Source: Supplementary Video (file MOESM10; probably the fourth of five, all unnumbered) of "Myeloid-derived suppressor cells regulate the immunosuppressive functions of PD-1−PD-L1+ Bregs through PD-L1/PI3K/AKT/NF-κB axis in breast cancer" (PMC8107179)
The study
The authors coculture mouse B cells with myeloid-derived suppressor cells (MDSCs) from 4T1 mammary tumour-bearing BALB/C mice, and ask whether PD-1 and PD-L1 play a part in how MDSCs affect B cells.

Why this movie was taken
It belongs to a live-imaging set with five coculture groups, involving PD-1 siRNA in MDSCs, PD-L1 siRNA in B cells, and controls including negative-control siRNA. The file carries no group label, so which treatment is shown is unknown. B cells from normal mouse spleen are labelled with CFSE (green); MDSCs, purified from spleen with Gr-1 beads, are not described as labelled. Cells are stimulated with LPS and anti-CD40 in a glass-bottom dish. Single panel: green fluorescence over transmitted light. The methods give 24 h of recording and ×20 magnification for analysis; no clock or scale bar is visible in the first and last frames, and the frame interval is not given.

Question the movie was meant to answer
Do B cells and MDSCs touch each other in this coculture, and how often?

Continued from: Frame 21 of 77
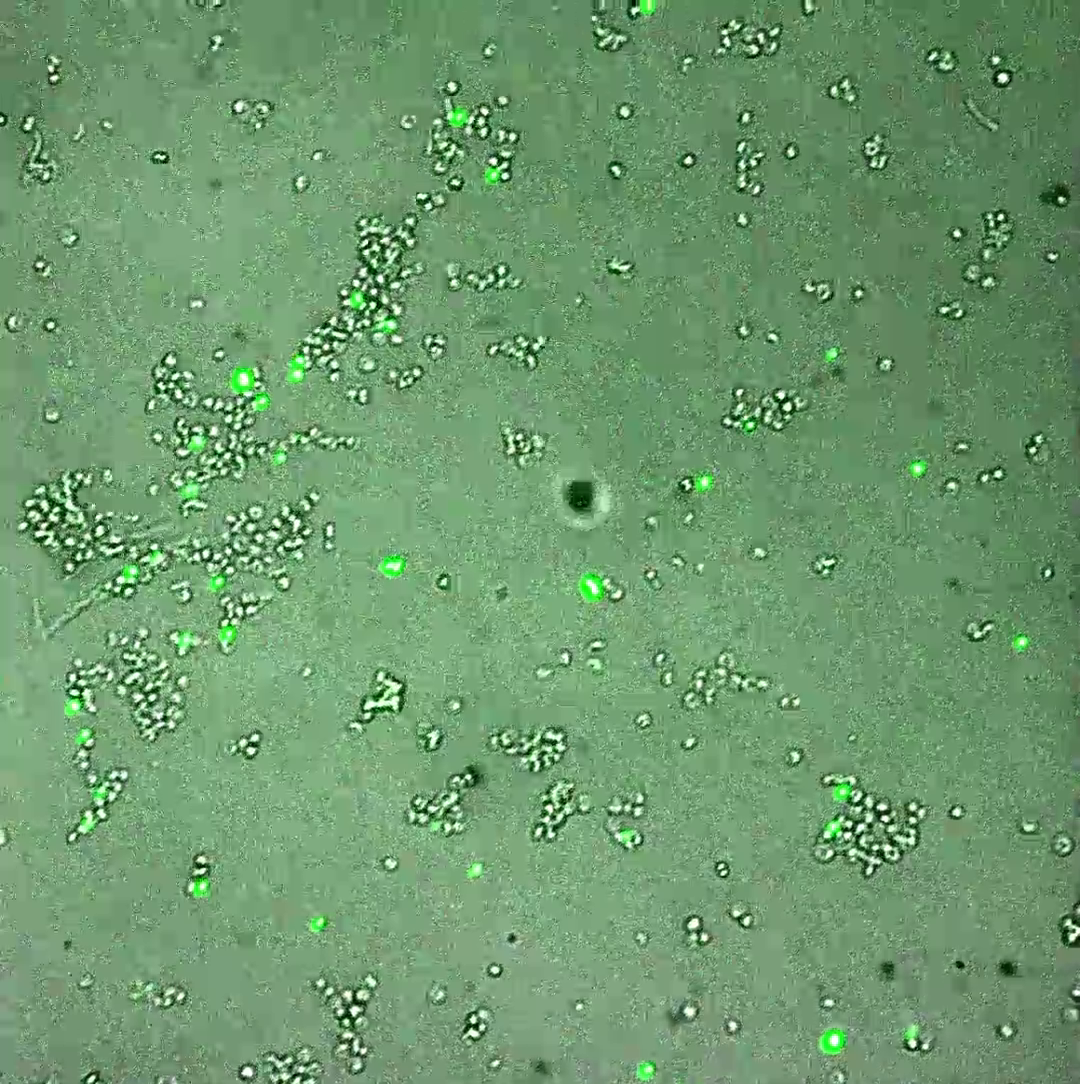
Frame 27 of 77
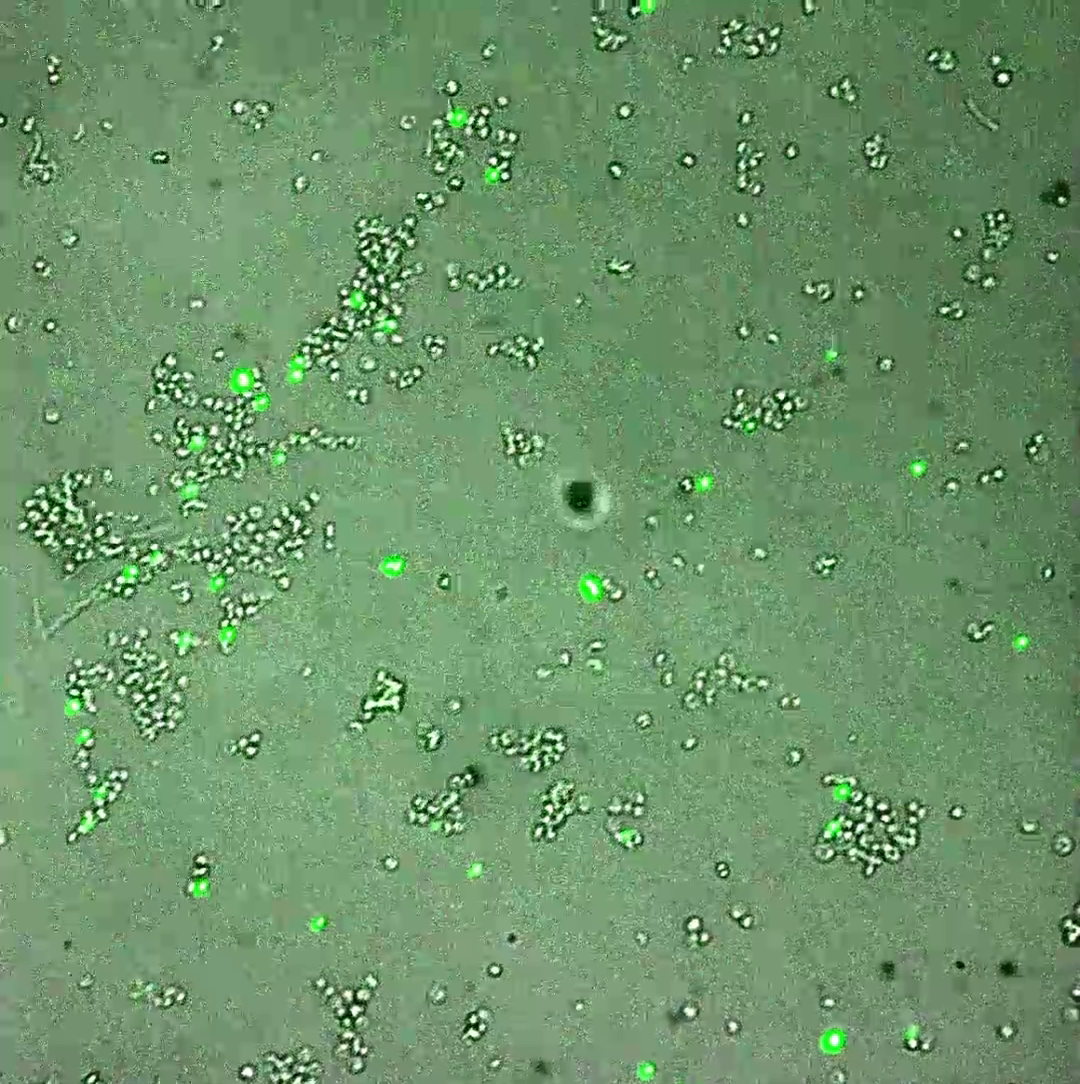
The coculture does not visibly change: the CFSE-labelled B cells keep their neighbours, the labelled pair at the chain tip and the very bright B cell that turned earlier stay as they were, and I see no joining, separation or division.

The stillness of the unlabelled cells is now informative too. Gr-1 selection enriches neutrophil-like and monocyte-like cells, which in other cultures often spread and crawl on glass, especially after LPS. In other recordings of this set, unlabelled cells do stretch and travel. Here even the single ones stay rounded and in place, so neither partner appears to be searching for the other. Either the interval is much shorter than a 24 h recording implies, or the cells are quiescent, perhaps from cooling or poor health; nothing here separates these. With both populations immobile, the existing contacts persist without being tested, and say nothing about whether PD-1 or PD-L1 holds them.

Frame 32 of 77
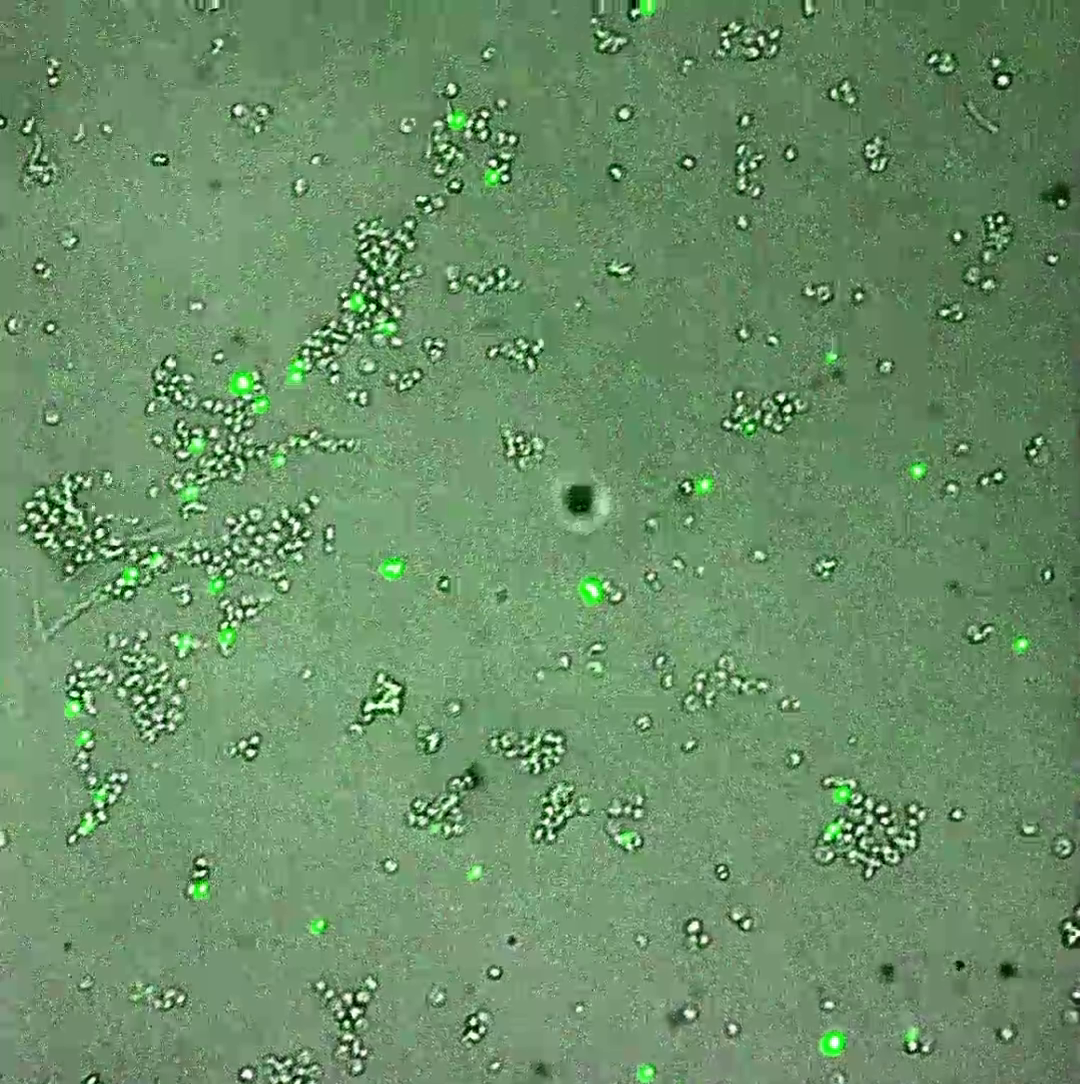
The coculture remains settled: CFSE-labelled B cells keep their unlabelled neighbours, the isolated ones gain none, and the labelled pair at the chain tip stays together. The slight common displacement of single cells, clusters and debris is again dish drift, so neither population shows active migration.

The labelled B cells also keep their dye, with none visibly vanishing or splitting into two dimmer daughters. CFSE is bound to intracellular proteins and tends to leak out when a membrane ruptures, so its retention argues against widespread lysis of B cells as the reason for their stillness. It does not show that they are healthy, because early apoptotic or quiescent cells can hold the dye too, and saturation would hide modest loss from the brightest ones. Contact number is therefore stable mainly because existing neighbours persist, with no observed encounter or detachment to indicate how PD-1 or PD-L1 might affect contact.

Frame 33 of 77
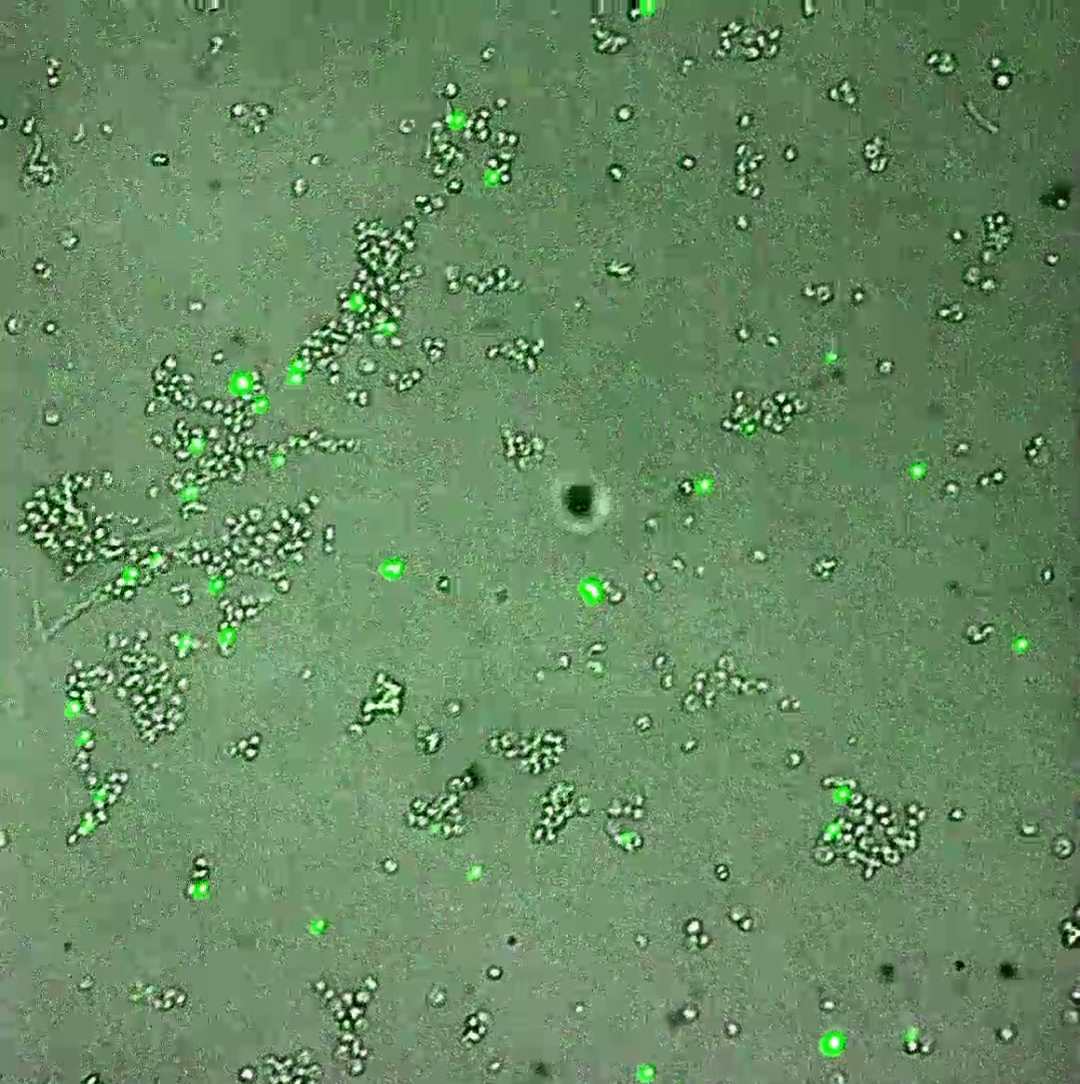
The coculture does not visibly change over this interval. Even in the densest region, where the chain and the neighbouring clusters offer B cells the most potential partners, each CFSE-labelled B cell keeps the same unlabelled neighbours, and the labelled pair stays at the chain tip. I see no joining, separation or division.

Crowding alone is therefore not producing visible exchange of partners. The cells are probably settled and poorly motile, although one short interval could miss slow rearrangement. A contact count here would largely repeat the previous one: the same neighbours counted again are persistent adjacency, not new encounters, and give no separate evidence for PD-1/PD-L1 binding.

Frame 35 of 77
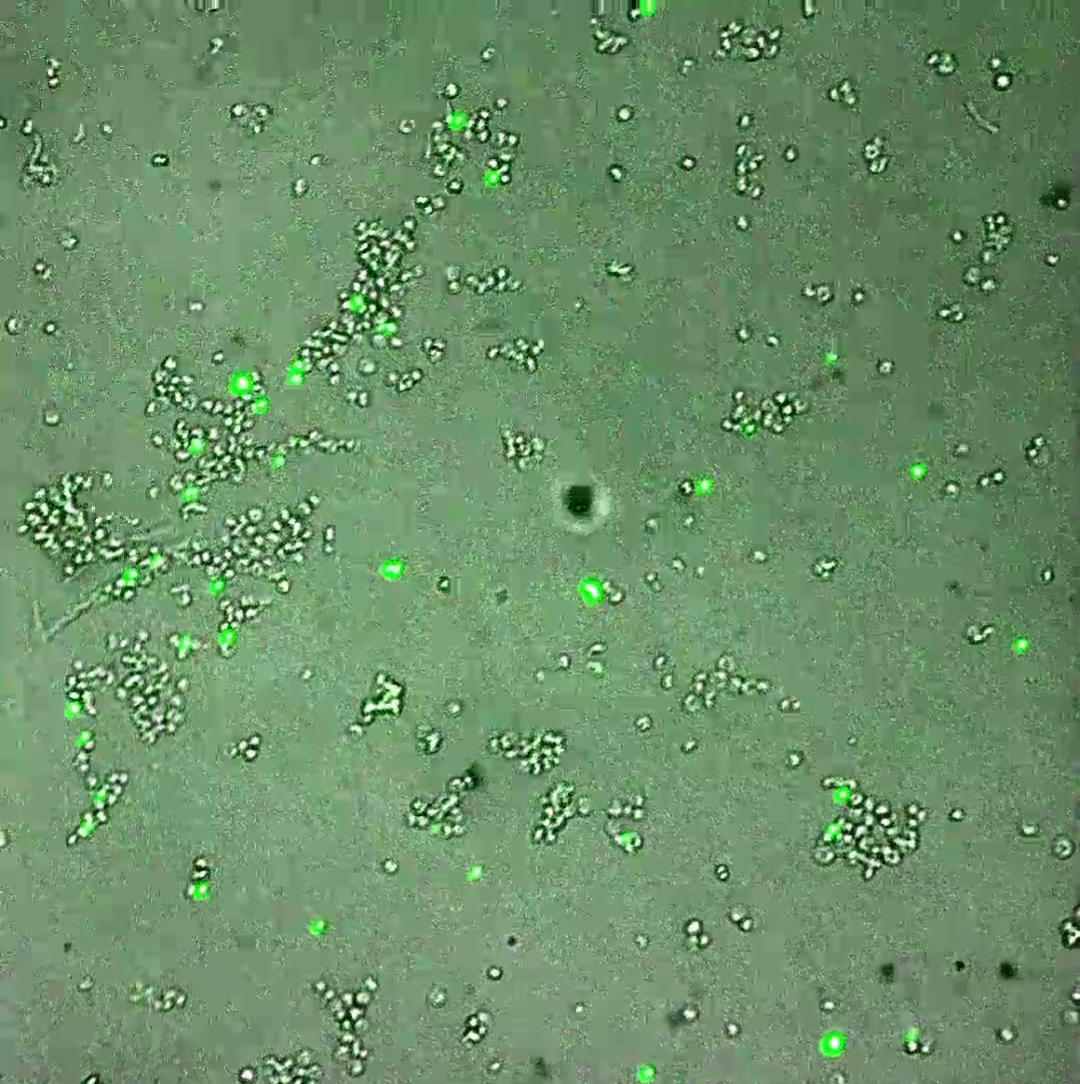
The coculture does not visibly change: CFSE-labelled B cells keep their unlabelled neighbours, isolated ones stay isolated, and the labelled pair remains at the chain tip. I see no joining, separation or division across these frames.

The B cells also show no clear enlargement. In other cultures, LPS and CD40 signalling drive resting B cells to grow into larger blasts over roughly the first day, before they divide. If the movie spans 24 h, nearly 11 h have passed and early growth might be under way, but a modest size increase would be hard to resolve in cells this small, and glare hides the true edge of the brightest ones. The absence of visible growth therefore fits a short recording, early activation or a weak response, and does not show that MDSCs are suppressing the B cells through PD-1/PD-L1.

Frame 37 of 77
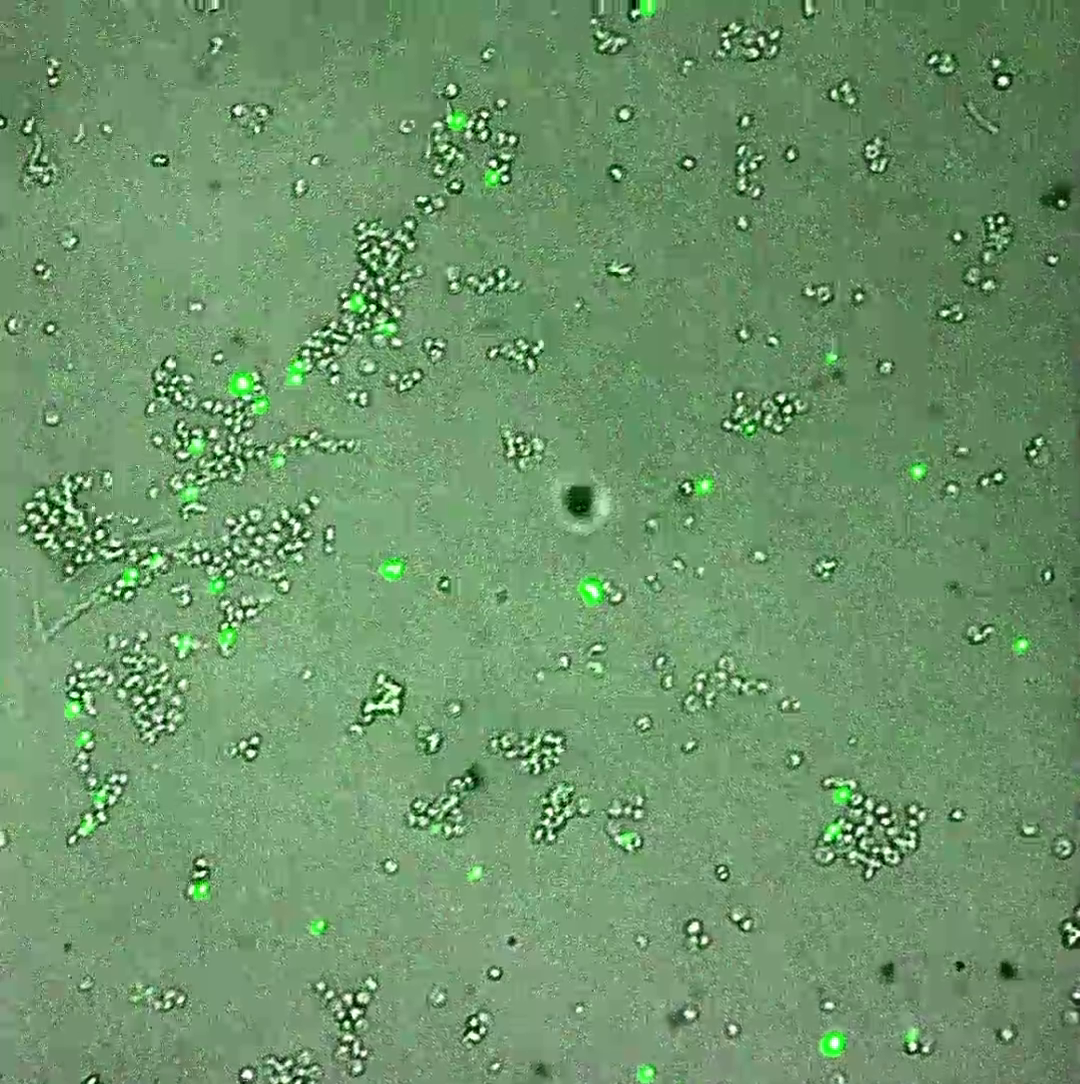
The coculture does not visibly change: CFSE-labelled B cells keep their unlabelled neighbours, the isolated ones stay alone, and the labelled pair remains at the chain tip. I see no joining, separation or division, so neither cell type is visibly searching for partners.

The settled arrangement itself offers another explanation for some contacts. In the dense region, B cells and unlabelled cells line up along thin, straight strands, probably fibres or scratches in the dish, although strands of DNA or matrix from damaged cells are also possible. Such a surface could trap both cell types side by side without any receptor binding between them. Cells in these rows may therefore be neighbours because they were caught on the same strand, and counting them as B cell–MDSC contacts could overstate specific adhesion, whatever PD-1 and PD-L1 are doing.

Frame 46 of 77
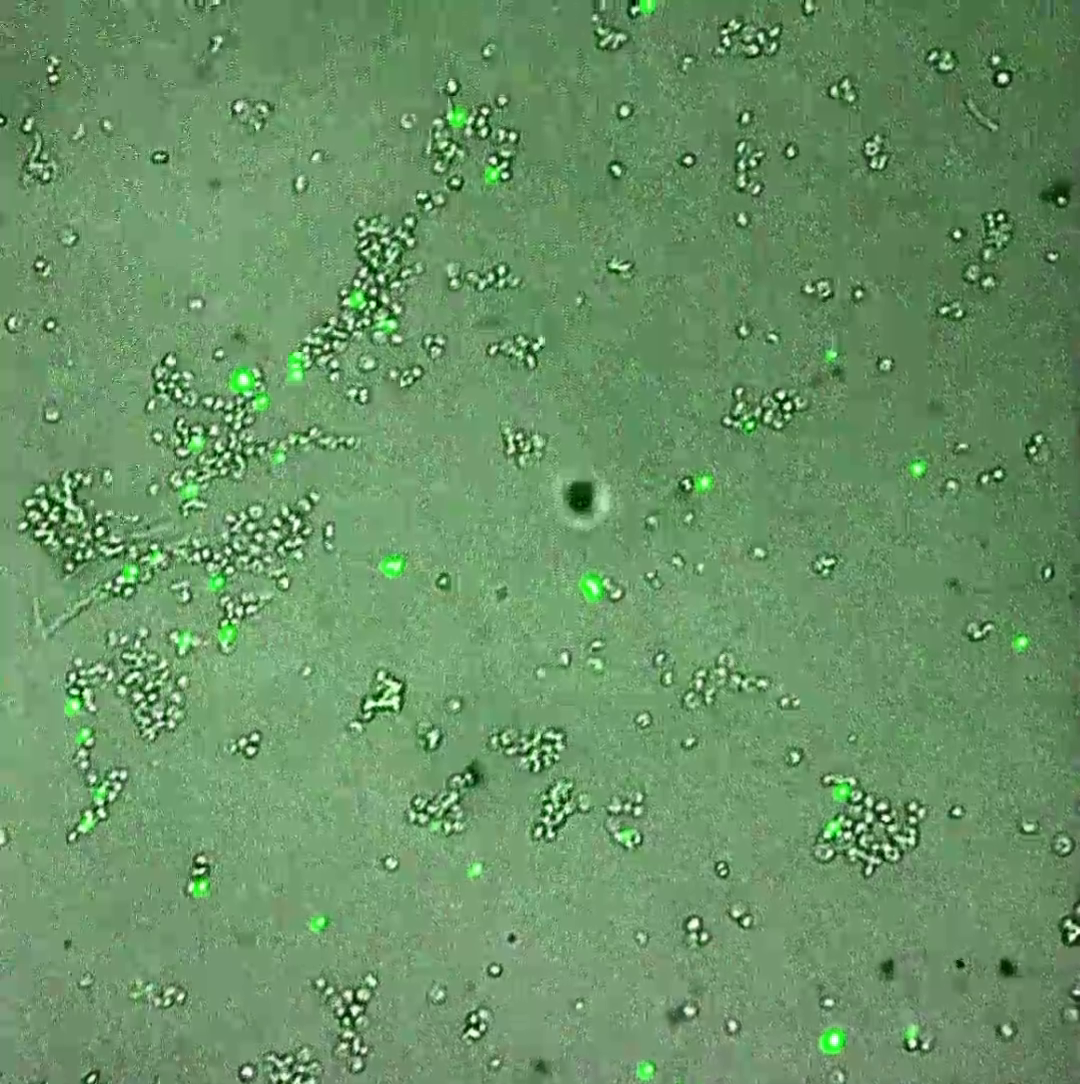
The coculture does not visibly change: CFSE-labelled B cells keep their unlabelled neighbours, isolated ones stay alone, and the labelled pair remains at the chain tip. Single cells and clusters share the same tiny displacement, so this is dish drift again, with no joining, separation or division.

The unlabelled population also keeps its members, with no clear swelling, fragmentation or disappearance. If the movie spans 24 h, about 14 h have passed. In other cultures, neutrophil-like MDSCs are short-lived and often begin dying within a day, although LPS can delay this. Their unchanged appearance, alongside the lack of crawling and B-cell growth, makes a recording much shorter than 24 h more plausible, but cells that were already dead or inert could look equally constant at this resolution. Either way, the lasting contacts remain the starting ones and do not test PD-1/PD-L1 binding.

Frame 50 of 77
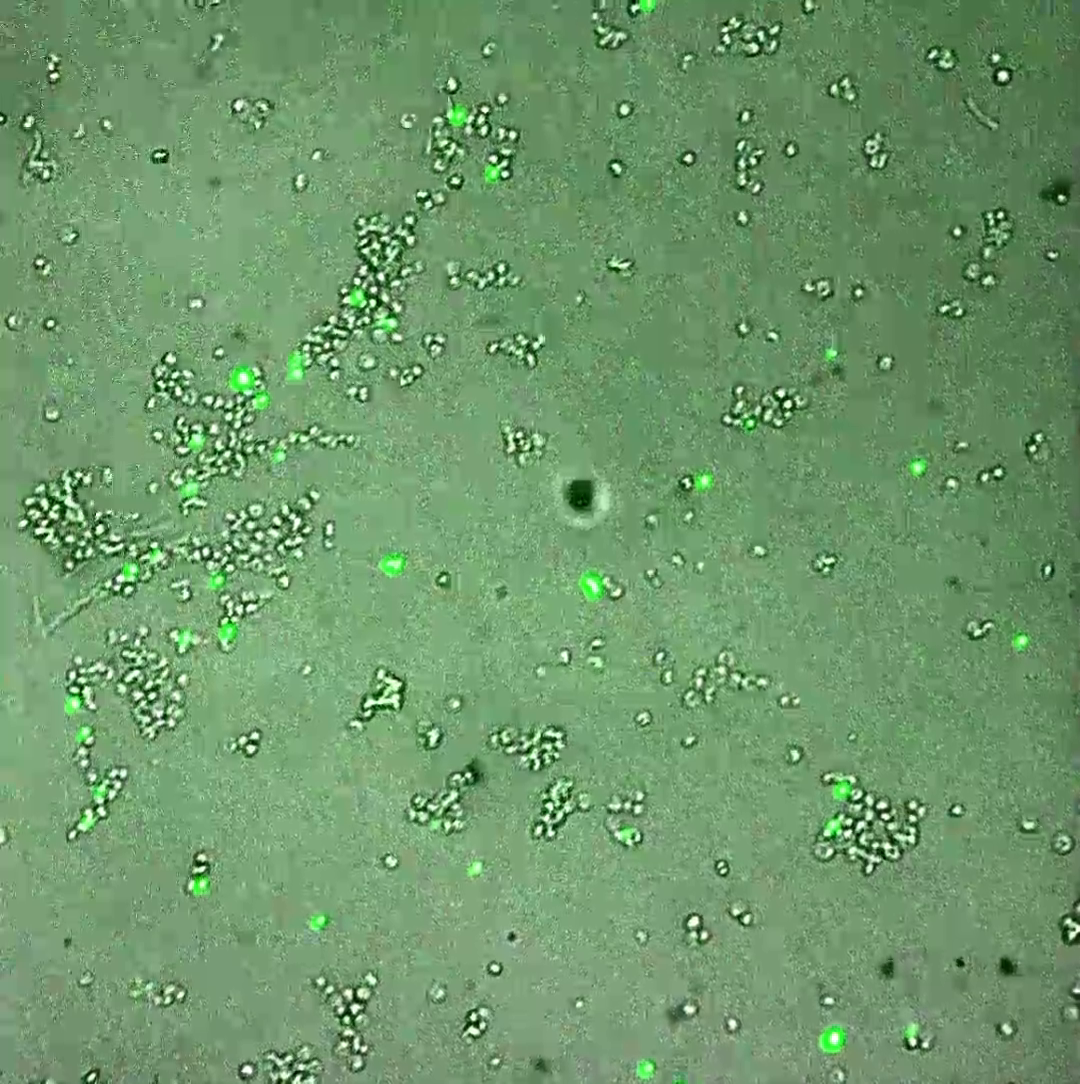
The coculture does not visibly change: CFSE-labelled B cells keep their unlabelled neighbours, isolated ones stay alone, and the labelled pair remains at the chain tip. Labelled and unlabelled cells move together by a tiny amount, whether clustered or single, so this is dish drift rather than crawling. I see no joining, separation or division.

This stability does not mean the two populations are not communicating. In other systems, MDSCs restrain lymphocytes through arginase, nitric oxide and other diffusible products as well as through membrane receptors, and neither route need move a cell. Receptor engagement where the membranes touch is also too fine to resolve here. The movie can therefore report who lies beside whom, but not whether a B cell is being inhibited, or whether PD-1/PD-L1 takes part.

